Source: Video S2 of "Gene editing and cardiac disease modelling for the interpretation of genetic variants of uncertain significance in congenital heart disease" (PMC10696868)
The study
The authors use CRISPR homology directed repair to put a patient's variant of uncertain significance in the cardiac transcription factor GATA4 (p.Arg283Cys) into human KOLF2-C1 induced pluripotent stem cells. They differentiate edited clones and matched wild-type clones into cardiomyocytes with a commercial kit and compare them.

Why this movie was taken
It is the representative light microscopy video of the variant cells, called GATA4_HDR (heterozygous clones; which clone is filmed is not stated). A companion video shows the wild-type cells. This is a single panel of transmitted light with no fluorescent marker, so brightness and texture come from the cells themselves. Cultures were scored at day 20 of differentiation, but the exact day of this recording, the frame interval and the total duration are not given, and no clock is printed. Scale bar 100 µm.

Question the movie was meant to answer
Do cardiomyocytes derived from the variant cells show contractile movement, and if so, how much of the field moves and with what pattern?

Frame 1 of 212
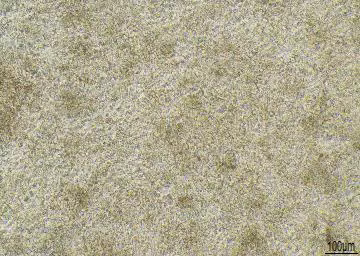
Human iPSC-derived cells heterozygous for GATA4 p.Arg283Cys form a dense, confluent culture here, directed toward the cardiac fate. GATA4 normally works with partners such as NKX2-5 and TBX5 to switch on cardiac genes, including those for sarcomere proteins. Residue 283 lies in the C-terminal zinc finger, which binds DNA, so the variant could plausibly weaken that programme, although one normal allele remains.

In iPSC-derived cardiomyocytes generally, spontaneous depolarisation lets calcium in and triggers more release from internal stores. Calcium then frees actin for myosin, and the sarcomeres shorten. Gap junctions pass the excitation between neighbours while adherens junctions and desmosomes transmit the pull, so a well-connected sheet beats together and poorly connected islands beat separately. The movie asks whether these variant cells contract, over how much of the sheet, and how synchronously.

At this moment the cells cover the whole field, roughly a millimetre across, with no obvious bare gaps. Denser patches, including a large one at one edge, absorb or scatter more light and are probably places where cells have piled up. Cell borders and striations are not resolved, so appearance cannot separate cardiomyocytes from non-cardiac cells. A single frame cannot show beating; this one serves as the positional reference, not necessarily a relaxed state.

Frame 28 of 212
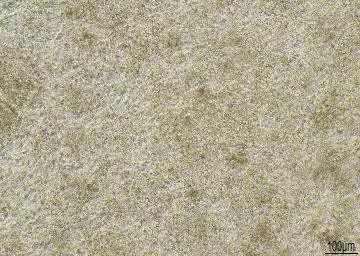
The variant sheet contracts and recoils three times in this interval, with shortest states near frames 9-10, 17 and 24-25. Each time, dense patches about 470 µm apart draw together by roughly 20-30 µm (about 4-6%) and separate again within a few frames. Spontaneous shortening of cardiomyocytes explains this best: a shifting stage preserves spacing, and migration would not keep reversing. Most patches also shift together by 20-40 µm and return, so pull is passed widely through the sheet, although some whole-field motion cannot be excluded because the scale bar is probably an overlay. At this frame the tissue is re-extended.

Probably, actin-myosin shortening in active cells pulls on their neighbours through cell-cell junctions. Non-cardiac cells may be carried passively, so a wide moving area need not mean that every cell contracts.

The clump near the centre darkens in each shortened phase and pales as the tissue recoils, perhaps because the sheet thickens or leaves focus. The beats come about seven or eight frames apart, but without a frame interval this gives no rate in seconds, and no pacemaker site is evident.

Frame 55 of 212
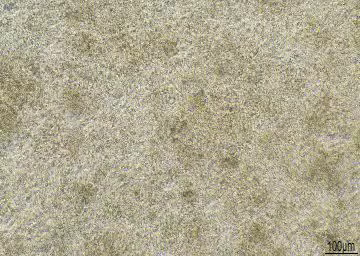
The variant sheet completes four more contractions, shortest near frames 31, 41, 48 and 54. In each, a patch in the upper middle and another below it, about 470 µm apart, draw together by roughly 15-30 µm (about 3-7%) and then move apart again, so the tissue is pulling against an elastic recoil. At this frame it is already recoiling from the last of them.

The clump near the centre darkens in the shortened phases and fades as the patches return. Probably its cells are packed together and thickened as neighbouring sarcomeres shorten, though a focus shift could add to this. The upper and right-hand patches travel farther than the lower ones or the large patch at the left edge, so strain is uneven: some regions may contract more strongly, be less firmly anchored, or simply be towed.

The coordinated shifts suggest coupling across much of the field, but not that every cell contracts. Beats follow one another by six to ten frames, so the spontaneous rhythm is repetitive but not strictly even. Whether that reflects a variable pacemaker or the way the clip was recorded cannot be told.

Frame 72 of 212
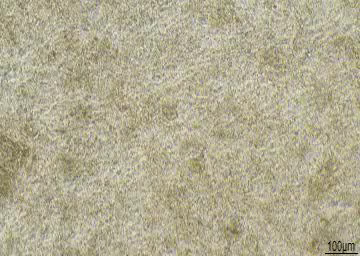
The variant cardiomyocytes keep beating for most of this interval, and then the field of view moves. Two more contractions, near frames 60 and 66, darken the clump near the centre and draw the upper-middle and lower patches together; it pales as they move about 15-25 µm apart again. That pairing strengthens the idea that the cells are compacted by shortening sarcomeres and recoil as they relax. The beats are about six frames apart, in line with those before, and the sheet is well extended when the move begins.

The large final shift is almost certainly not contraction. Patches across the sheet, including the one at the left edge that had moved least, travel nearly 200 µm in the same direction with their spacing largely kept, while the scale bar stays put. Probably the dish or stage was moved, bringing new tissue into view; the image is also smeared along that direction. The scale bar is therefore an overlay, so shared displacements in earlier notes are weak evidence for beating, and changes in spacing are the better evidence.

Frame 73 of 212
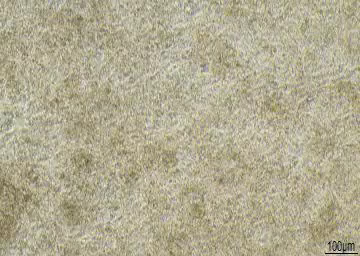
The variant sheet shows no contraction that can be read in this single-frame step, because it is being carried bodily through the field. Dense patches at the left edge, near the centre and on the right all travel about 140 µm the same way with their relative positions nearly unchanged, while the overlaid scale bar stays still. Sarcomere shortening would pull neighbouring patches together by different amounts, and cells could not crawl this far together between consecutive frames, so the dish or stage is almost certainly still moving. Any remaining spacing differences, around 10 µm, are too close to the motion smear to count as strain.

The patches stay in register during the move, consistent with a sheet still attached to the dish. Newly exposed tissue along the upper edge is also confluent and patchy, but whether its cells beat is unknown. Earlier reference positions no longer apply; beating must now be judged from patch spacing once the view settles.

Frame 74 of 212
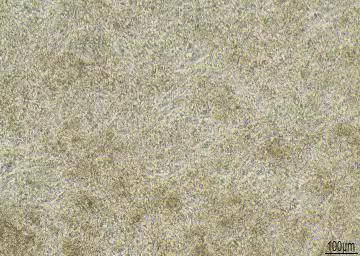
The variant sheet is still being carried through the field by movement of the dish or stage, so this step shows no contraction that can be read. Dense patches at the left, the centre and the right all travel about 130-140 µm the same way while the overlaid scale bar stays put. That is slightly less than in the previous step, and the smear has eased, so the move may be slowing.

Left-hand patches also slip sideways by perhaps 10 µm more than right-hand ones. A beat could narrow the spacing this way, but so could position error on blurred patches, so I would not count it as shortening.

The tissue entering along the upper edge is again confluent. Pale oblique streaks in the upper half, now sharper, keep their place relative to the patches, so they belong to the sheet. They may be aligned cells or thinner tracts between piled-up areas, but without resolved sarcomeres they cannot be called cardiomyocytes.

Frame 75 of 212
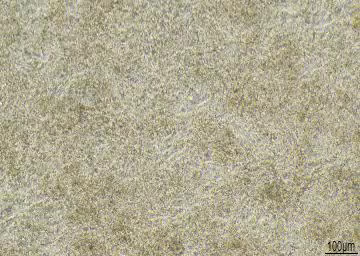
The variant sheet is still being carried bodily through the field by dish or stage movement, so no contraction can be read from this step. Dense patches at the left, near the centre and on the right, along with the pale oblique streaks between them, all travel about 130 µm in the same direction and keep their spacing to within roughly 10 µm. A beat that shortened the sheet by the 25 µm seen earlier between distant patches should have shown as a spacing change, so any strain here is smaller than that or hidden by the move. It does not mean the cells have stopped beating.

The step is nearly as large as the last one, so the slowing I suggested is not clearly supported. The sideways slip of the left-hand patches does not obviously continue either, which favours position error over shortening.

The tissue entering along the upper edge is confluent, with pale tracts and dense patches like the rest, but its ability to contract remains untested.

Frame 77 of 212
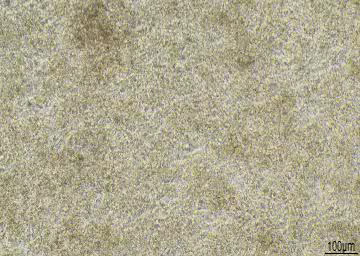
The variant sheet contracts while the dish or stage is still carrying it. Across the line of travel, which transport and its smear should not compress, the right-hand tissue is drawn roughly 20 µm toward the left-hand tissue between frames 75 and 77, about 3% over some 670 µm. The sideways slip grows over both frames and is much the same along the height of the shared tissue, so shortening sarcomeres explain it better than blurred patch edges. The newly exposed part of the culture therefore contains, or is pulled by, contracting cardiomyocytes. Shortening along the line of travel cannot be judged as safely.

The move itself has become slower and uneven: the pale streak near the centre and the patches around it travel about 150 µm over two frames, roughly 60 and then 90 µm, compared with about 130 µm per frame before. The slowing I suggested earlier is therefore now better supported, though it is not smooth.

A compact dense patch about 100 µm across comes in along the upper edge, probably a thicker pile of cells.

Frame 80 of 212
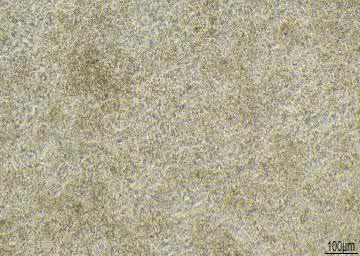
The variant sheet re-extends from the contraction of the last note while the dish or stage still carries it. Across the line of travel, the right-hand tissue moves back out by roughly 25-30 µm relative to the left-hand tissue, and its width has recovered almost fully by this frame. Shortening that builds over about two frames and reverses over about three is what a beat and elastic recoil would give, and a rigidly moving dish would not.

The dense patch that entered at the upper edge is larger than I reported, nearer 150-200 µm now that it is fully in view. It is darkest while the sheet is short and pales as the sheet lengthens, so its cells probably packed together and then spread as the sarcomeres relaxed. A change of focus or lighting could add to this.

The central pale streak and the dense patches at the left and right travel about 150 µm the same way over three frames, roughly 50 µm per frame with the last step the largest, so the move has not settled.

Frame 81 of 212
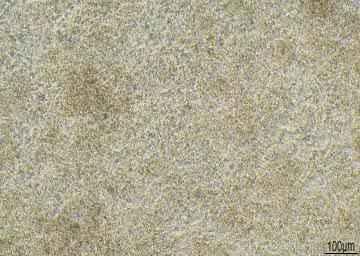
The variant sheet stays near its extended state in this single step while the dish or stage carries it, as expected between beats. The large dense patch at the upper left, the small one at the upper right, the lower-left patch and the central pale streak all travel about 60 µm the same way. The spacing between the two left-hand patches, roughly 400 µm apart, stays the same to within about 10 µm, and a shortening like the 25 µm seen before the move would probably have shown here. The step is a little shorter than the last one, so the move is uneven and has not settled.

The upper-left dense patch stays pale and does not compact, which fits relaxed cells after the recent beat. Another compact dense area, probably piled-up cells, enters at the upper right within a confluent sheet; whether it contracts is untested.

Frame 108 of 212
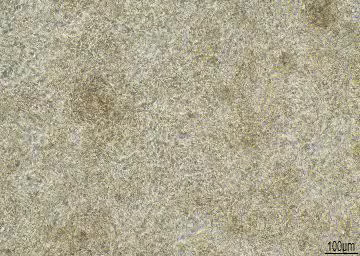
The variant sheet rests and then beats twice more, now that dish or stage transport has stopped and the new tissue is held in view. The last 20-30 µm of transport falls mostly at the start. Through frames 83-93 the sheet keeps nearly the same area, a pause longer than the gap between beats in the first area. It then contracts near frames 95-96 and 105-106, and is re-extended at this frame. In these beats the small upper-right patch and the large upper-left patch, about 600 µm apart, close by roughly 20-35 µm and reopen. Shaking or drift of the dish would not change that spacing.

The contraction is not simultaneous. In the first beat the left-hand tissue shortens first while the right-hand tissue is stretched, and the right shortens one to two frames later. Probably excitation arrives from the left or from beyond that edge, although slower contraction on the right could look similar.

The upper-left patch darkens sharply in both beats and pales between them, in step with shortening of its own region, so its cells are probably packed together. It travels less than the right-hand tissue but is clearly not inactive.

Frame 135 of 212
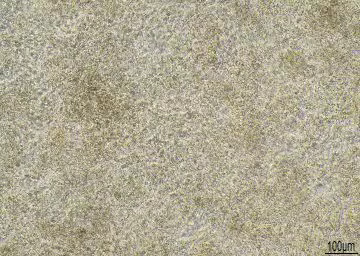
The variant sheet beats three more times, with shortest states near frames 113-114, 120-121 and 128-129. Two dense patches on its upper right swing toward the large upper-left patch and back each time, while the upper-left patch stays within about 15 µm. The smaller right-hand patch closes by roughly 30-40 µm over a separation of about 600 µm (about 5-7%), which a shaken dish would not do.

Both right-hand patches look darker when drawn in and paler when moved out, as they are at this frame. That fits cells packing together as sarcomeres shorten and then spreading on recoil, although focus could also pale them.

The left side moves less but shortens locally about as deeply as the right, so its steadiness does not mean it is less contractile. Probably opposing pulls balance there, or it is better anchored. The left again tends to shorten slightly ahead of the right, which suggests a wave of contraction crossing the field rather than one instantaneous squeeze. The beats follow one another by seven or eight frames, a fairly even run, but without a frame interval this gives no rate in seconds.

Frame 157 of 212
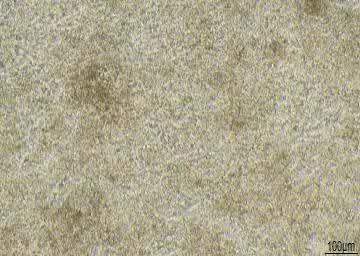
The variant cardiomyocytes contract and recoil through three more shortened phases, near frames 139-140 and 145-146 and then the current one, which begins at frame 156. Each time, the two right-hand patches are pulled toward the large upper-left patch, which shifts sideways by only about 10-15 µm. The smaller one, about 600 µm away, closes by roughly 25-50 µm (about 4-8%), and the tissue re-extends between pulls. The gaps between these beats, about 11, 6 and 11 frames, are less even than in the run before.

In these shortened phases the right-hand patches and a fainter area below them darken, then fade on extension. The upper-left patch darkens with them. This favours widespread shortening that packs cells together, nearly but not exactly in phase, probably coordinated through junctions, although tissue shifting in focus could darken patches too, and towed cells need not be contracting.

By this frame the whole sheet has also shifted about 50 µm opposite to the earlier transport, with smear along that line, so the dish or stage is probably moving again just as the sheet is contracting.

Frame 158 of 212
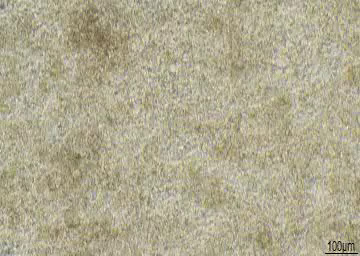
The variant sheet is still in its shortened state while movement of the dish or stage carries it rapidly back through the field. Across the line of travel, which transport and smear should not compress, the tissue is about 5% narrower than at rest, essentially the same as one frame ago. The cells were therefore caught near the peak of the contraction that began just before the move; they have not paused.

The large upper-left patch, the lower-left patch, the central pale streak and the faint right-hand patch all travel about 170 µm opposite to the first transport, while the overlaid scale bar stays put. Their spacing changes little from the last frame, as expected if the shortened state is simply being held. This confirms the renewed movement suspected in the last note.

The two right-hand patches that gave the clearest strain have left past the upper edge, so that measurement ends here. The lower edge brings in confluent tissue with dense and pale areas, probably some of what passed out during the first move.

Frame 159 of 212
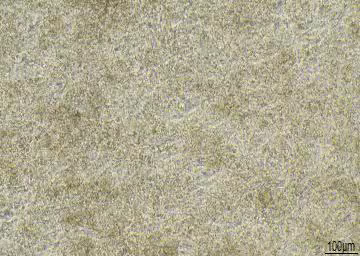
The variant sheet begins to relax while the dish or stage still carries it back through the field. Across the line of travel, the tissue is now about 3% narrower than at rest, compared with about 5% one frame ago, as the right-hand side moves back out. Elastic recoil after the sarcomeres release explains this better than the transport, which runs at right angles to it. The change in one step is only about 10 µm between distant regions, so it is clear from the whole field but not from any single pair of patches.

The lower-left dense patch, the central pale streak and the patches to its right all travel about 125-140 µm in the same direction as in the last step. The step is shorter than the previous one and the smear has largely eased, so the transport may be slowing. The pale oblique tracts are readable again and keep their place among the denser areas, as expected of a sheet still attached to its dish.

The large upper-left patch, the stiller reference for the earlier strain, has almost left. The tissue entering along the lower edge is confluent, with dense and pale areas.

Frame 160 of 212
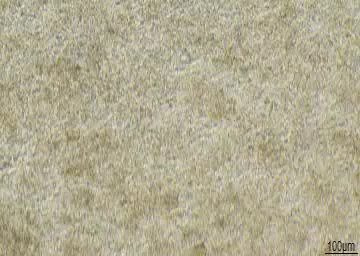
The variant sheet has almost finished relaxing, though the dish or stage still carries it back through the field. Across the line of travel, the shared tissue is now only about 1% narrower than at rest, down from about 3% one frame ago, as the right-hand side recoils outward again. Together with the last steps this traces most of one contraction and its recoil through the move. Less of the reference tissue remains in view, so this estimate is weaker than the earlier ones, and strain along the line of travel stays hidden by smear.

The central pale streak, the dense patches at the lower left and those to the right of centre all travel about 140 µm in the same direction. The step is at least as long as the last one and smear has returned, so the slowing I suggested at frame 159 is not supported. The dense patches look softer and paler together; relaxation may contribute, but blur is enough to explain it.

Newly exposed tissue along the lower edge is confluent, with a broad dense area at the lower-left corner that is probably piled-up cells.

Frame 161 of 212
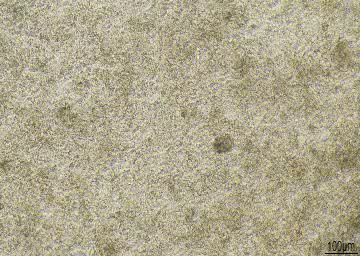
The movie now shows a different part of the variant culture, or possibly another dish, so nothing the cells did links this frame to the last one. None of the earlier landmarks, including the central pale streak, can be matched by a shift like the recent 125-180 µm steps, and the smear is gone at once. A cut between recordings is therefore most likely, though an unusually large stage jump cannot be excluded. The tissue that came in at the lower edge during the return move leaves without having its contractility tested.

The cells here are again confluent, with fainter, more diffuse dense areas. A sharply rounded dark body about 60 µm across lies right of centre, too large for a typical single cell and probably a compact aggregate or a clump of dead cells. Its separations of roughly 450-500 µm from the dense patches at the left and upper right give new references for strain, if it is attached. One frame cannot show whether this tissue beats.

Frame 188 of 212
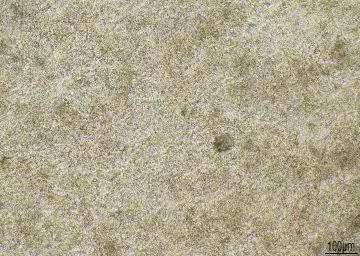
The variant sheet contracts in this newly filmed area too, with one clear beat near frames 182-183. The earlier part of the interval says nothing about it: up to frame 178 the fine image texture barely changes between frames and some frames are exact repeats, so this is probably a held or slowed picture rather than a resting sheet. Live motion starts at frame 179, and the beat follows within a few frames.

The left-hand patch and the upper right-hand patch draw together by roughly 20 µm over about 860 µm (about 2%) and have re-extended by this frame. Nearly all of this closing lies between the left-hand patch and the rounded body, about 490 µm apart; the spacing from the body to the upper right-hand patch hardly changes. Sarcomeres therefore probably shorten mainly through the left and centre, while the upper right contracts little.

The left-hand patch and one near the upper right darken in the shortened phase and are paler now, as seen earlier when cells packed together, though focus could contribute. The rounded body moves with the sheet by about 10 µm and is probably attached, though it shows no clear beat of its own. One beat gives no rhythm for this area.

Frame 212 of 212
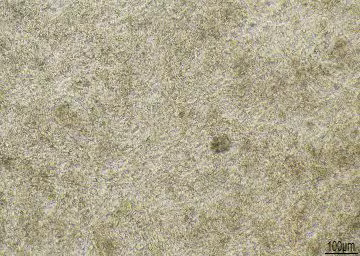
The variant sheet contracts twice more in this area, near frames 190 and 204, and a further beat is starting as the movie ends. The left-hand and upper right-hand patches, about 860 µm apart, draw together by roughly 20 µm in the first (about 2%) and 35 µm in the second (about 4%), then re-extend. As before, most of the closing lies between the left-hand patch and the rounded body, while the upper right shortens little and is probably towed. The lower tissue tends to shorten about a frame after the upper left. The left-hand patch and one near the upper right darken in both phases and pale between, which fits cell packing, though focus may contribute.

At this last frame most of the sheet is extended, but the lower-left region has begun to shorten. The gap from 190 to 204 is about twice the preceding one. Around frame 197 the left-hand patch is pulled outward by about 10 µm with little shortening in view, perhaps by tissue beating beyond the field.

Overall, these heterozygous GATA4 cells show widespread, coordinated but unevenly timed contraction. How many cells contract actively, and whether the variant weakens them, requires cell-type markers and quantitative comparison with wild type.

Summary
Human iPSC-derived cells heterozygous for GATA4 p.Arg283Cys form a confluent sheet that shortens and recoils repeatedly. In cardiomyocytes generally, excitation raises calcium, actin-myosin shortens the sarcomeres, and junctions spread both excitation and pull. Here only the mechanical result is visible, and times are frame numbers because no interval is given.

In the first area (frames 1 to 71) the sheet beats nine times, near frames 10, 17, 25, 31, 41, 48, 54, 60 and 66; patches about 470 µm apart close by roughly 15-30 µm. Dish or stage movement then carries the sheet (about 72-82), and another beat is readable within it at about 76-79. After a pause (83-93), the new tissue beats near 96, 106, 114, 120, 128, 139, 146 and 157, its right-hand patches closing on a steadier upper-left patch by about 4-8%. The sheet relaxes from the last beat while being carried back (158-160). A cut opens another area, first as a nearly frozen picture (161-178), then with beats near 183, 190 and 204 that close patches about 860 µm apart by 2-4%. Dense patches darken in most beats, probably as cells pack together.

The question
The movie answers this partly. It clearly shows contractile movement in the variant culture: patch spacing shortens and recovers in all three areas, which rigid dish movement cannot produce. Most of the visible field moves. The pattern is coordinated but graded, and not quite simultaneous: in the second area the left tends to shorten one to two frames before the right. Some regions, such as the upper right of the third area, hardly shorten. No independently beating islands were identified.

Beats are usually 6-11 frames apart, with longer gaps (about 79-95 and 190-204), so the rhythm is uneven in frames. In the companion wild-type clip, beats recur about every 14 frames with little variation. Neither clip states its frame interval, so rates in seconds cannot be compared, and one clip of each cannot show whether the variant changes contraction. The fraction of contracting cells is also unknown, because neighbours may be towed. Frames 72-75 and 161-178 say little or nothing about beating.

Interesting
First, contraction seems to cross the field. In the second area, clearest at frames 94-96, the left-hand tissue shortens while the right is stretched, and the right shortens one to two frames later. Excitation may arrive from the left, or the right may simply contract more slowly. My confidence is good in the order and low in the cause; calcium or voltage imaging of the same field would separate these.

Second, the upper-left patch travels only about 10-15 µm while tissue about 600 µm away closes by 25-50 µm (frames 108-157). Its own region still shortens about as deeply as the rest and darkens with each beat, so weak contraction is an unlikely reason. Balanced pulls or firmer anchoring fit better. My confidence is moderate; traction force microscopy with troponin T staining would test it.

Third, the rhythm is uneven, with a pause after the beat caught during the first move and a doubled gap at 190-204. The stage movement may have disturbed the cells, beats may have failed to enter the field, or frames may have been dropped in editing. My confidence in any cause is low; longer, unedited recordings of several variant and wild-type clones with timestamps would tell.

